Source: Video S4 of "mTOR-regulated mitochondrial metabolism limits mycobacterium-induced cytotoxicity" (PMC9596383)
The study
The authors infect zebrafish larvae and human THP-1 macrophages with mycobacteria, alter host metabolism by mutation or drugs, and follow the infected macrophages.

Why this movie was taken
It compares infected larvae treated with 2-deoxy-D-glucose (2DG, a glucose analog that inhibits glycolysis; 50 mM in the related figure) with larvae given the solvent control (0.5% DMSO). Tg(mpeg1:YFP) larvae received about 150 fluorescent Mycobacterium marinum through the caudal vein and were filmed by time-lapse confocal microscopy 3 days after infection. Green: macrophages (YFP). Magenta: bacteria. The grey background appears to be transmitted light. Images were taken every 2-5 min for about 6 h. The printed clock is in h:min:s; scale bar 100 µm. The first and last frames show different fields, so the sequences probably play one after another with the clock restarting; which treatment comes first is not known from these frames. Arrows mark cells chosen by the authors.

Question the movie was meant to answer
How do infected and uninfected macrophages behave over about 6 h, and does this differ between 2DG and DMSO?

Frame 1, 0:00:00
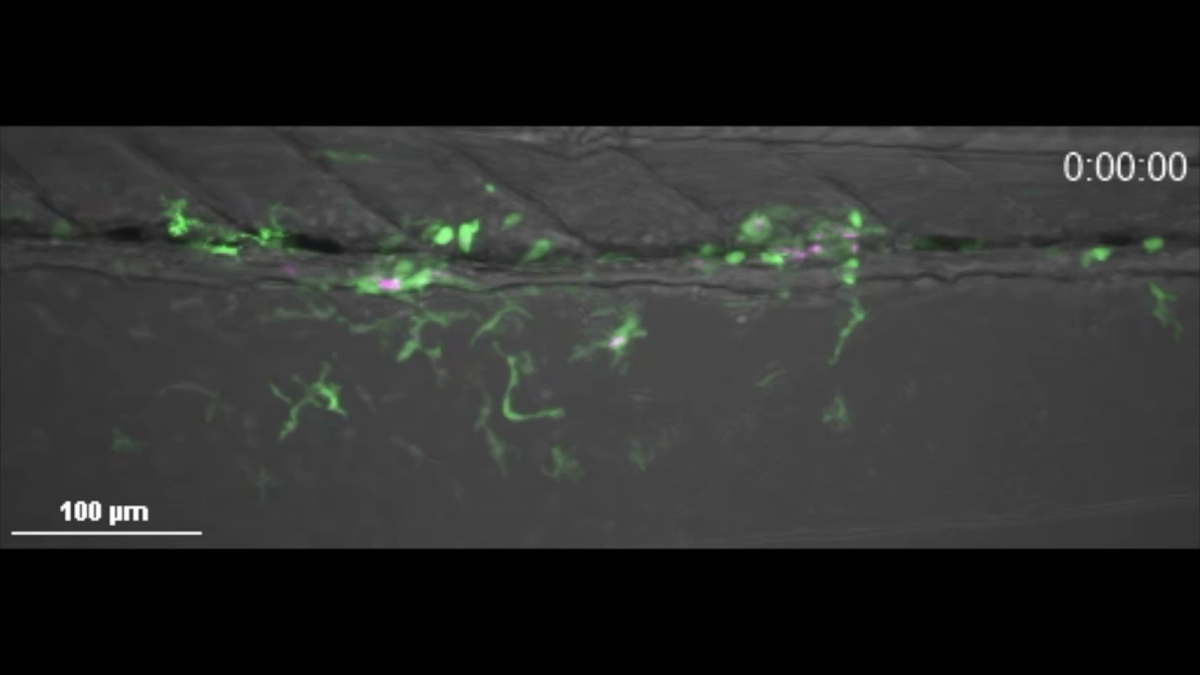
Macrophages are confronting *Mycobacterium marinum* in what appears to be the larval tail: muscle segments lie above a pigmented strip, probably the caudal vein and blood-forming tissue, with the thin ventral fin below. Macrophages normally patrol such tissue, crawling on actin-driven protrusions and engulfing microbes. *M. marinum* can survive and multiply inside them, and from other work, infected macrophages may recruit neighbours into granulomas or die and release bacteria to grow outside cells. 2DG is phosphorylated by hexokinase but cannot proceed through glycolysis, cutting ATP and the pyruvate supplied to mitochondria. The movie tests whether this changes macrophage behaviour or survival; this field's treatment is unknown.

Three days into infection, most YFP-positive macrophages carry no visible bacteria. Those in the fin are mostly branched or elongated, as expected of cells probing thin tissue, while many along the vascular strip are rounder and clustered. Bacteria sit in a few foci there, in a large rounded macrophage just above, and in one branched fin macrophage, so infection has not abolished that cell's protrusions. Some bacterial signal in the strip has little YFP around it, so it could be extracellular, in dim or dying macrophages, or in other cells. One frame cannot distinguish these, nor show who is moving. Loss of YFP around persisting bacteria would suggest macrophage death.

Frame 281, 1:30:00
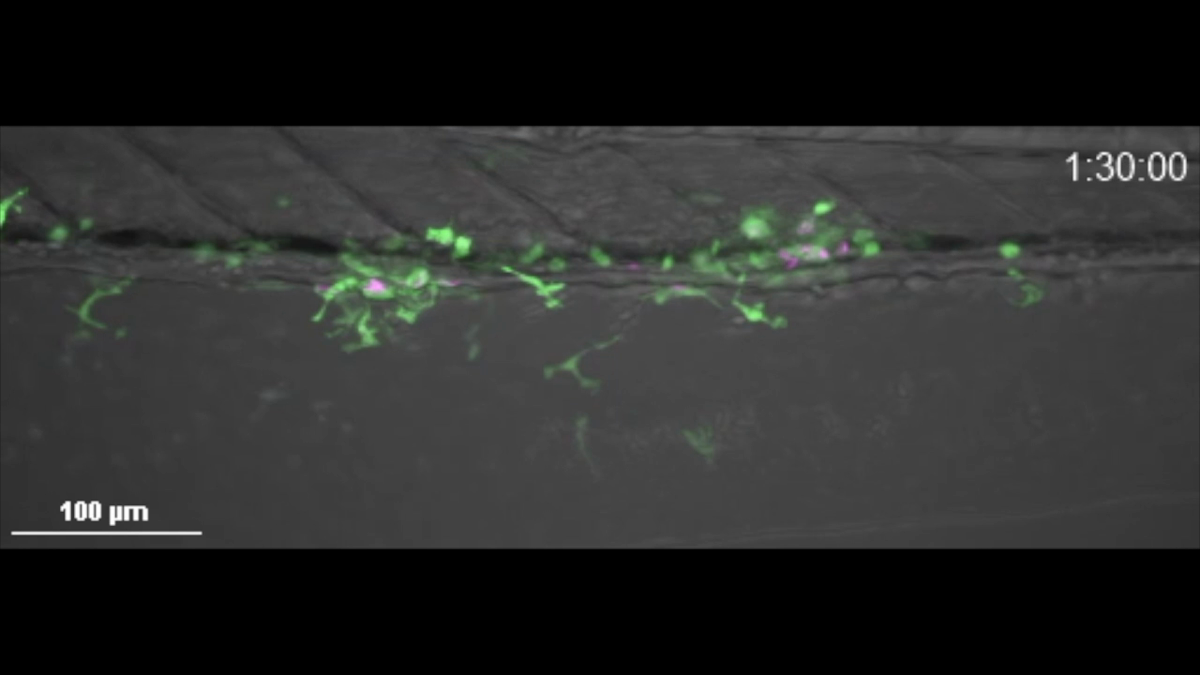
Under the solvent control, infection still leaves macrophages motile: a DMSO caption appears early in this interval, resolving the treatment I had called unknown. The infected fin macrophage keeps remodelling its branches and carries its bacteria to the ventral edge of the vascular strip by about 1:06. It then flattens along that edge as a dim, elongated cell, with the bacteria still inside its outline at 1:30, so it has neither died nor dropped its cargo. A separate small bacterial spot becomes visible inside the strip at 1:06 while this cell is still in view. Little YFP surrounds that spot, so a dim host, a deeper cell or released bacteria all remain possible.

An apparently uninfected macrophage travels roughly 85 µm along the strip in the first hour, about 1.5 µm/min, before leaving the field. Other branched macrophages collect beneath the bacterial focus at the ventral edge of the strip, where a denser group stands by 1:30, consistent with recruitment, though chance encounters could contribute. Both main bacterial foci stay anchored, with YFP-positive cells around them. Fewer macrophages remain in the distal fin; movement inward or out of focus could explain this without death.

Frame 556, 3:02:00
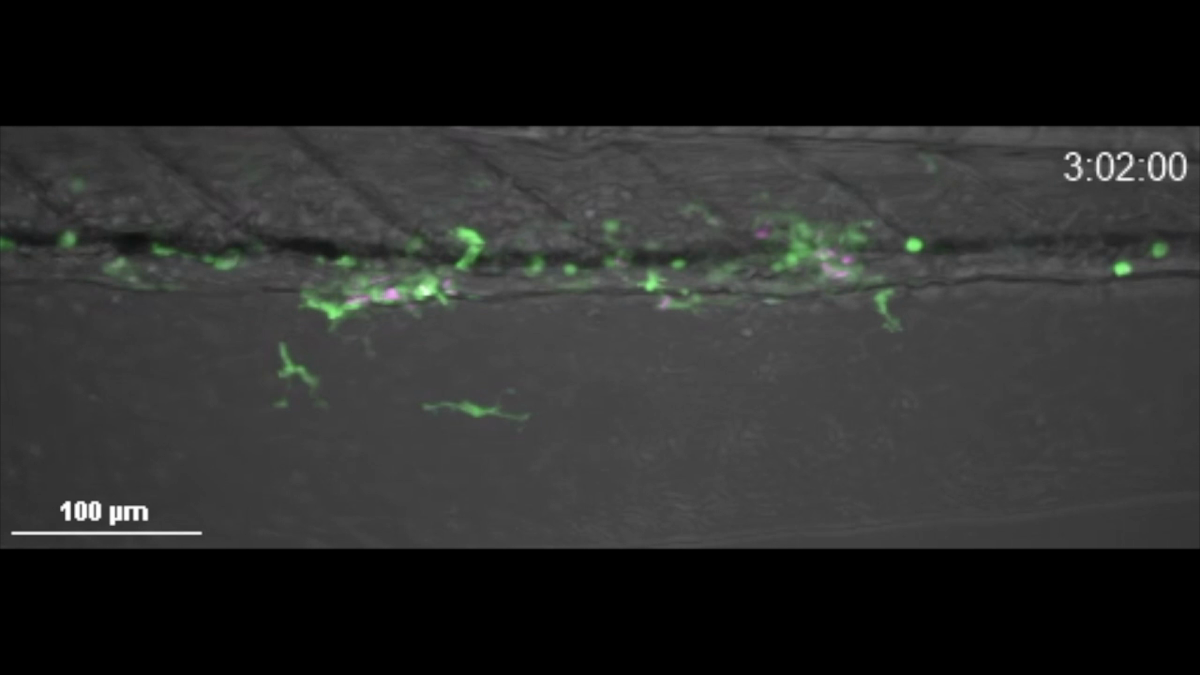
Under solvent, the bacterial foci stay put while macrophages come and go around them. Most of the branched cells beneath the ventral focus leave by about 2:30, so the crowd I called consistent with recruitment was at least partly transient. What appears to be one uninfected fin macrophage covers about 155 µm between 2:16 and 3:02 (roughly 3.4 µm/min), passing below this focus without joining it.

The infected fin macrophage pulls up into the strip by 1:50. A cell with bacteria, probably the same one, leaves from the same place at 2:50 and crawls about 30 µm along the fin edge by 3:02, so carrying bacteria does not pin it.

In the other focus, the large rounded macrophage puts out an arm toward its neighbours from 2:06, and YFP has left its bacterial spot by 2:16. The spot stays visible and fixed afterwards, so loss of focus is unlikely. The gradual, process-forming change fits the host moving off or being drawn away better than sudden breakdown, but death remains possible. An elongated bacterial patch beside the ventral focus also gains and loses YFP contact as neighbours move, so bare bacteria alone do not prove a dead host.

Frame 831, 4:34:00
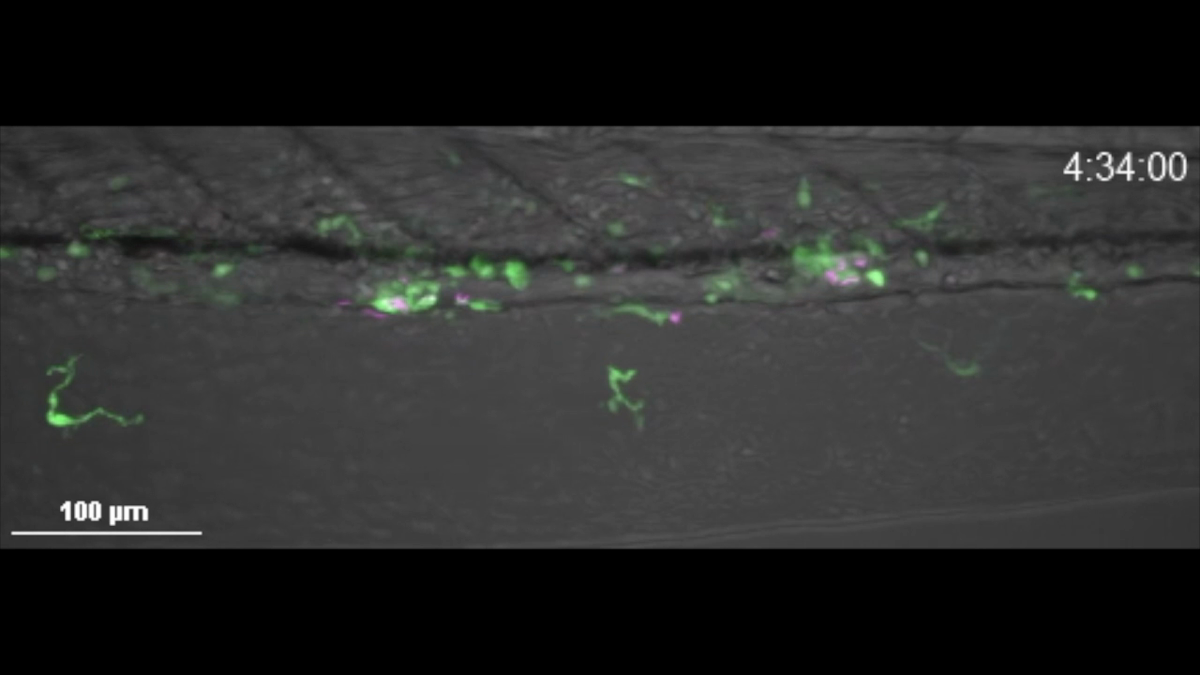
Under solvent, the foci act as stable cores with a mobile fringe, as expected of an early granuloma. Most branched macrophages around the ventral focus disperse by about 4:00, leaving a compact YFP-bright group around the main bacterial patch. Another macrophage reaches its underside around 4:18 and is no longer distinct by 4:34, so it may have joined or moved on. Bacterial patches at the edges stay nearly fixed with little YFP around them, so some bacteria may be extracellular or in dim hosts.

At the other focus, a rounded macrophage still until about 4:02 appears to shift roughly 25 µm to its edge by 4:34. This fits local recruitment and again argues that rounding need not mean death.

Between the foci, the infected macrophage that came out of the strip keeps its bacteria through repeated changes of shape, branched at 3:24, compact around 3:52 and elongated by 4:34, while staying within about 30 µm. It is plainly a living host. The separate spot within the strip persists with little YFP. Bacteria-free branched macrophages keep entering the fin, so motility persists after 4.5 hours of imaging.

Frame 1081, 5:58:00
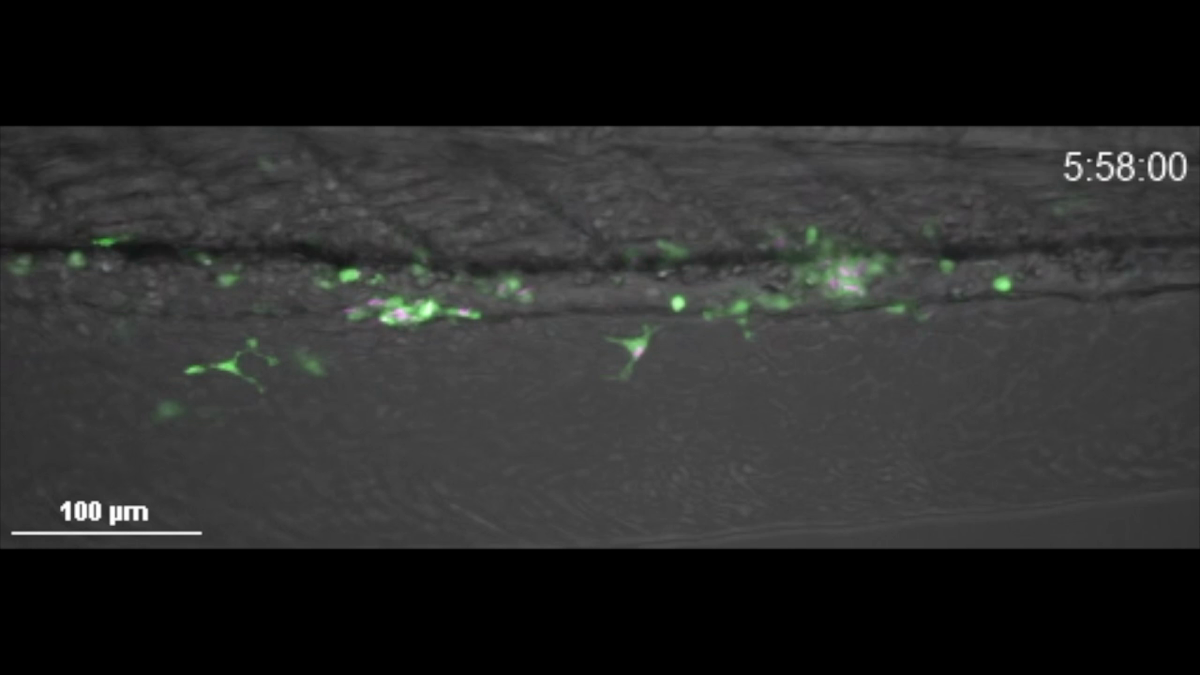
Under solvent, infected macrophages stay mobile while the cores persist. The infected macrophage between the foci moves from the ventral edge of the strip into the fin by 4:48. It holds the bacteria at one end while elongated, shortens to a compact body with a thin process by 5:30, then puts out new processes by 5:58. Carrying bacteria has blocked neither shape change nor movement, though its net travel is only about 25 µm.

Beside the ventral focus, a bacterial patch with little YFP around it is met from 5:16 by a macrophage extending from the core and lies within its outline by 5:58. This suggests contact or uptake, although overlap in depth could mimic it.

A bright rounded macrophage, probably the one I proposed was recruited to the other focus, instead leaves it, moving about 100 µm along the strip (1.2 µm/min), so that was at most a transient visit. Both foci keep their YFP-positive cells, and no death is clearly visible.

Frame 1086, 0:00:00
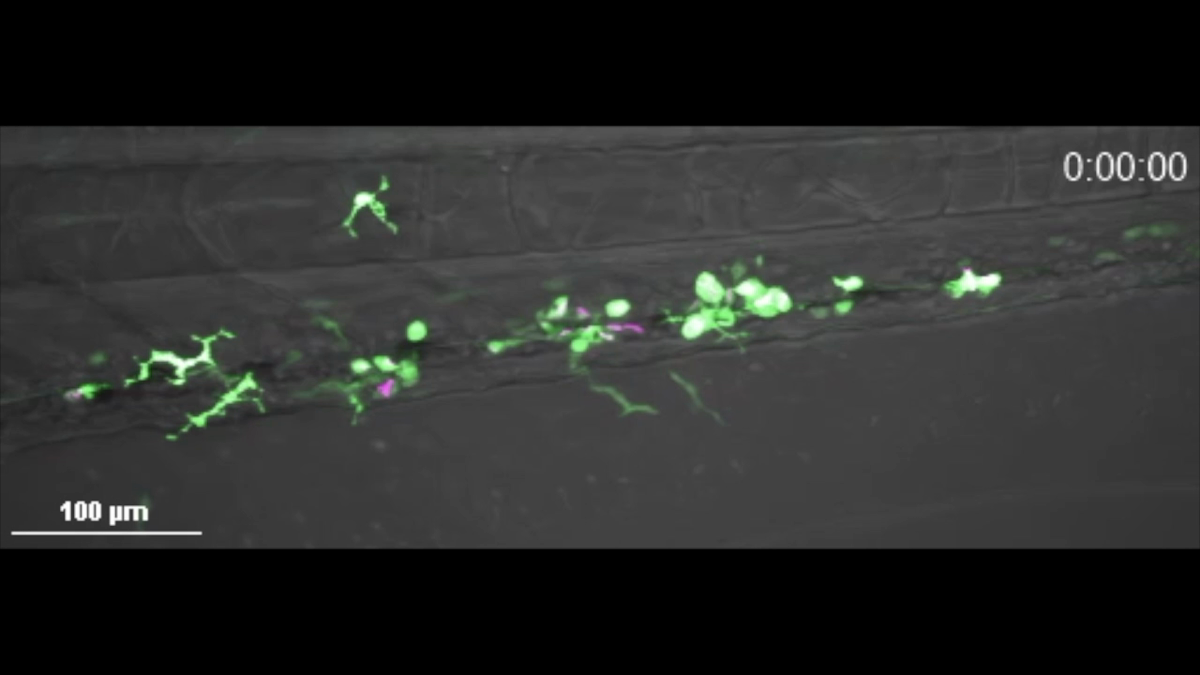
The clock has restarted in a different field, so these differences are not changes in the cells followed above. This is probably the 2DG sequence, but no treatment label is visible here, and a second control larva remains possible.

At this starting point, some macrophages keep long, branched processes: two at one end of the vascular strip, one over the notochord region, and thin ones in the fin. If this is 2DG, partial glycolytic block has not abolished protrusions, perhaps because mitochondria burn other fuels. Other YFP-bright macrophages are rounded and packed along the vessel, fitting early aggregation, although rounding did not predict death under solvent.

Bacteria lie beside several of these groups. One elongated patch, about 18 µm long, has little YFP around it, so it may be a bacterial cord growing outside cells, or sit in a dim or dying host. Loss of YFP while bacteria persist would favour host death; one frame cannot show movement or survival.

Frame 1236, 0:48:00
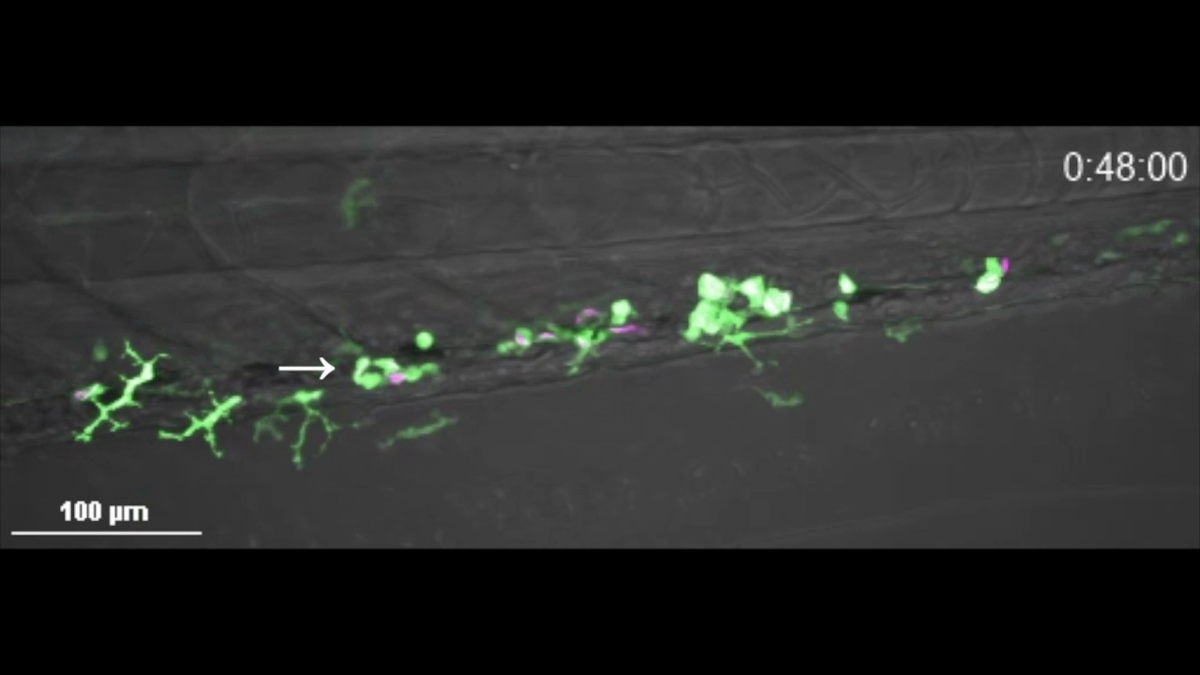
Under 2DG, now confirmed by a caption, bacteria-free macrophages still crawl while two infected ones round up. What appears to be one fin macrophage travels about 110 µm between 0:06 and 0:38 (roughly 3.5 µm/min, matching the fastest control cell), then slows. Partial glycolytic block therefore leaves enough ATP for actin-driven migration, probably from mitochondria burning other fuels. Two brighter branched macrophages remodel their arms with little net travel.

Beside the elongated bacterial patch, an infected macrophage moves about 20 µm along the vessel from 0:18, trailing its body behind its bacteria, and is round by 0:36. A bright macrophage at the far end of the vessel contracts from an elongated to a compact shape between 0:40 and 0:48, briefly showing bacteria at its edge, so it is infected. Rounding alone did not predict death under solvent.

Beside the arrowed macrophage, the bacterial clump that first lay at the edge of the YFP-positive group overlaps it from about 0:14, suggesting engulfment or a shifting host, unless they merely overlap in depth. The notochord-region macrophage dims steadily, but the underlying tissue also changes appearance, so loss of focus is likelier than death.

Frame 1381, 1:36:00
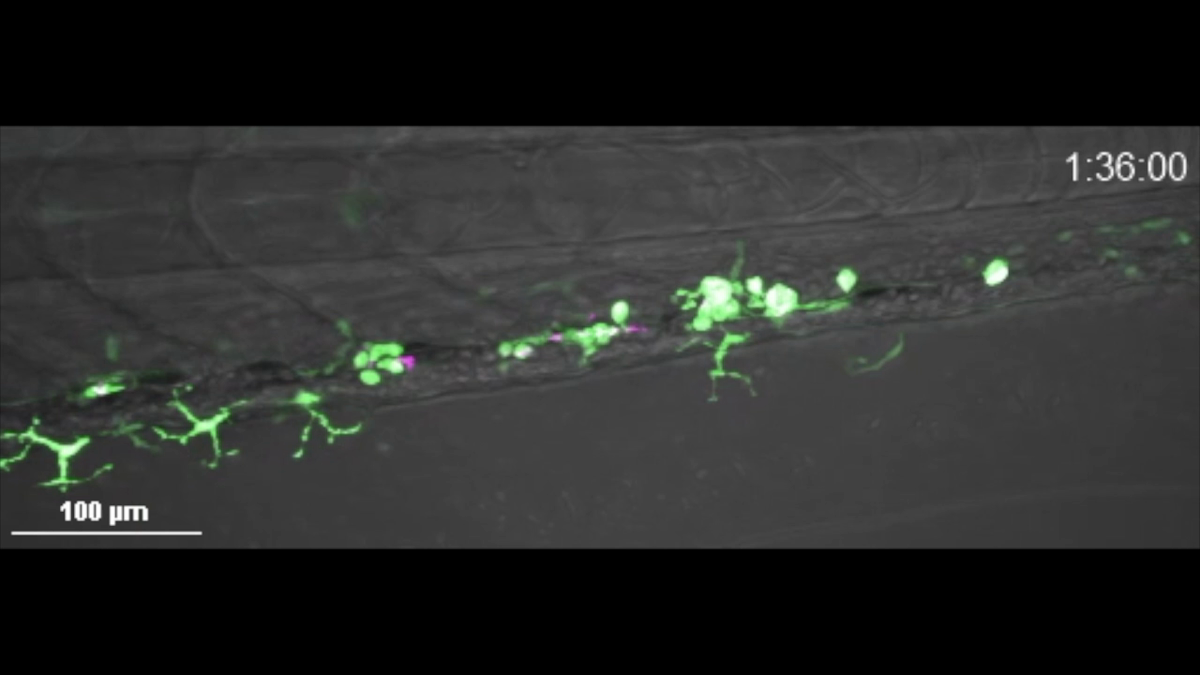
Under 2DG, an infected macrophage in the arrowed group probably dies. The elongated host, with bacteria lying along it, puts out a small bleb at 0:54, is still bright at 0:56, and has lost nearly all its YFP by 0:58, leaving a thin curved strand of bacteria where its body had been. Neighbours stay sharp, so membrane failure fits better than loss of focus, though very fast withdrawal cannot be excluded. Mitochondria short of pyruvate could lower a host's tolerance, but the frames do not show metabolism.

The smooth bodies left around it, roughly 8-10 µm across, are neighbours that were already present rather than its fragments. A rounded macrophage just above elongates at 1:32 and joins them, so these are mostly living cells. Beside them, the larger bacterial clump protrudes uncovered by 1:36, weakening my engulfment reading.

The damage is not general. At the end of the strip, an infected macrophage elongates along the vessel with its bacteria now overlapped by YFP. Beside it, a bacteria-free branched macrophage moves about 40 µm into the fin, mostly after 1:04, so my "little net travel" no longer holds for that cell. The large cluster persists but becomes lumpier as a branched macrophage extends into the fin beneath it.

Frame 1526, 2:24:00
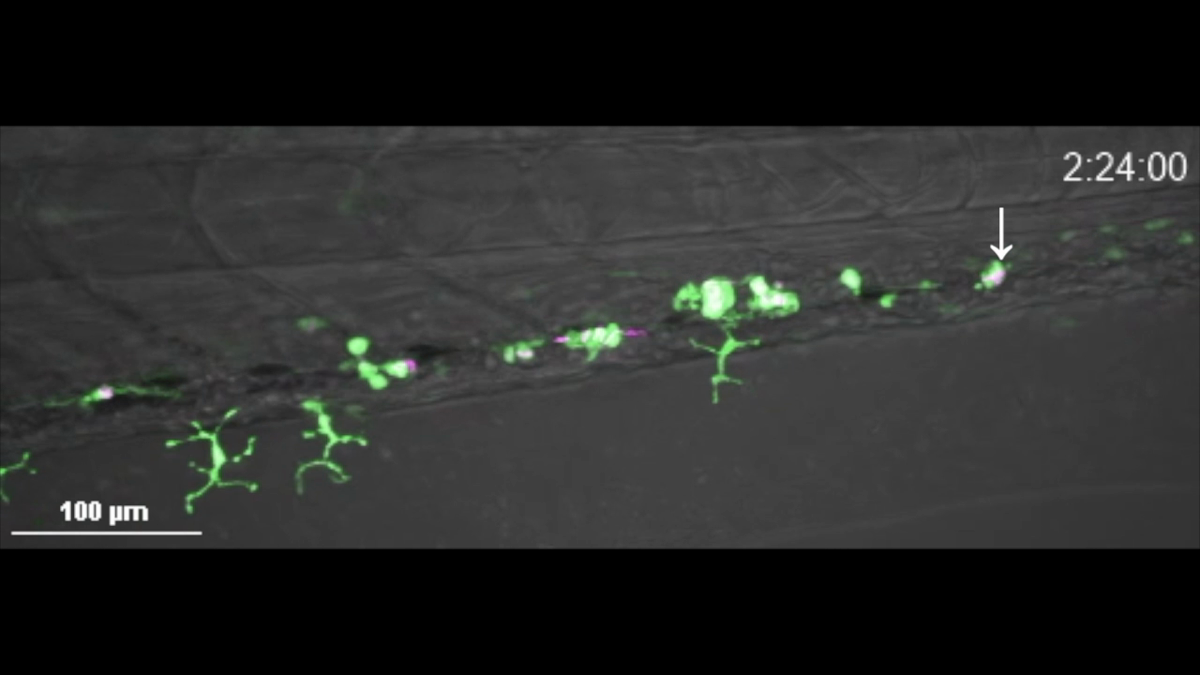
Under 2DG, another infected macrophage dies. The newly arrowed rounded cell stays compact through 2:12, throws off small YFP-bright blebs from 2:16, and by 2:24 has shrunk to dim remnants around clearly visible bacteria. Nearby macrophages remain sharp, which favours breakdown of the host over loss of focus. Blebbing is typical of the apoptosis described for dying infected macrophages in other zebrafish work (PMC12893048), but no death marker is present here. Glycolytic block may have starved its mitochondria of pyruvate, lowering its tolerance of infection; the frames cannot show that mechanism.

The earlier marked group keeps its bright rounded bodies, which shift, merge and separate, one ending above the others by 2:20. They behave as small living cells, and the bacterial strand left by the first arrowed host stays thin and faint among them.

Death is not general. The infected macrophage at the end of the strip stretches a process along the vessel, spanning about 65-70 µm with its bacteria near the middle. A rounded macrophage joins the group around the elongated bacterial patch, and two apparently bacteria-free branched macrophages shift about 20 µm into the fin.

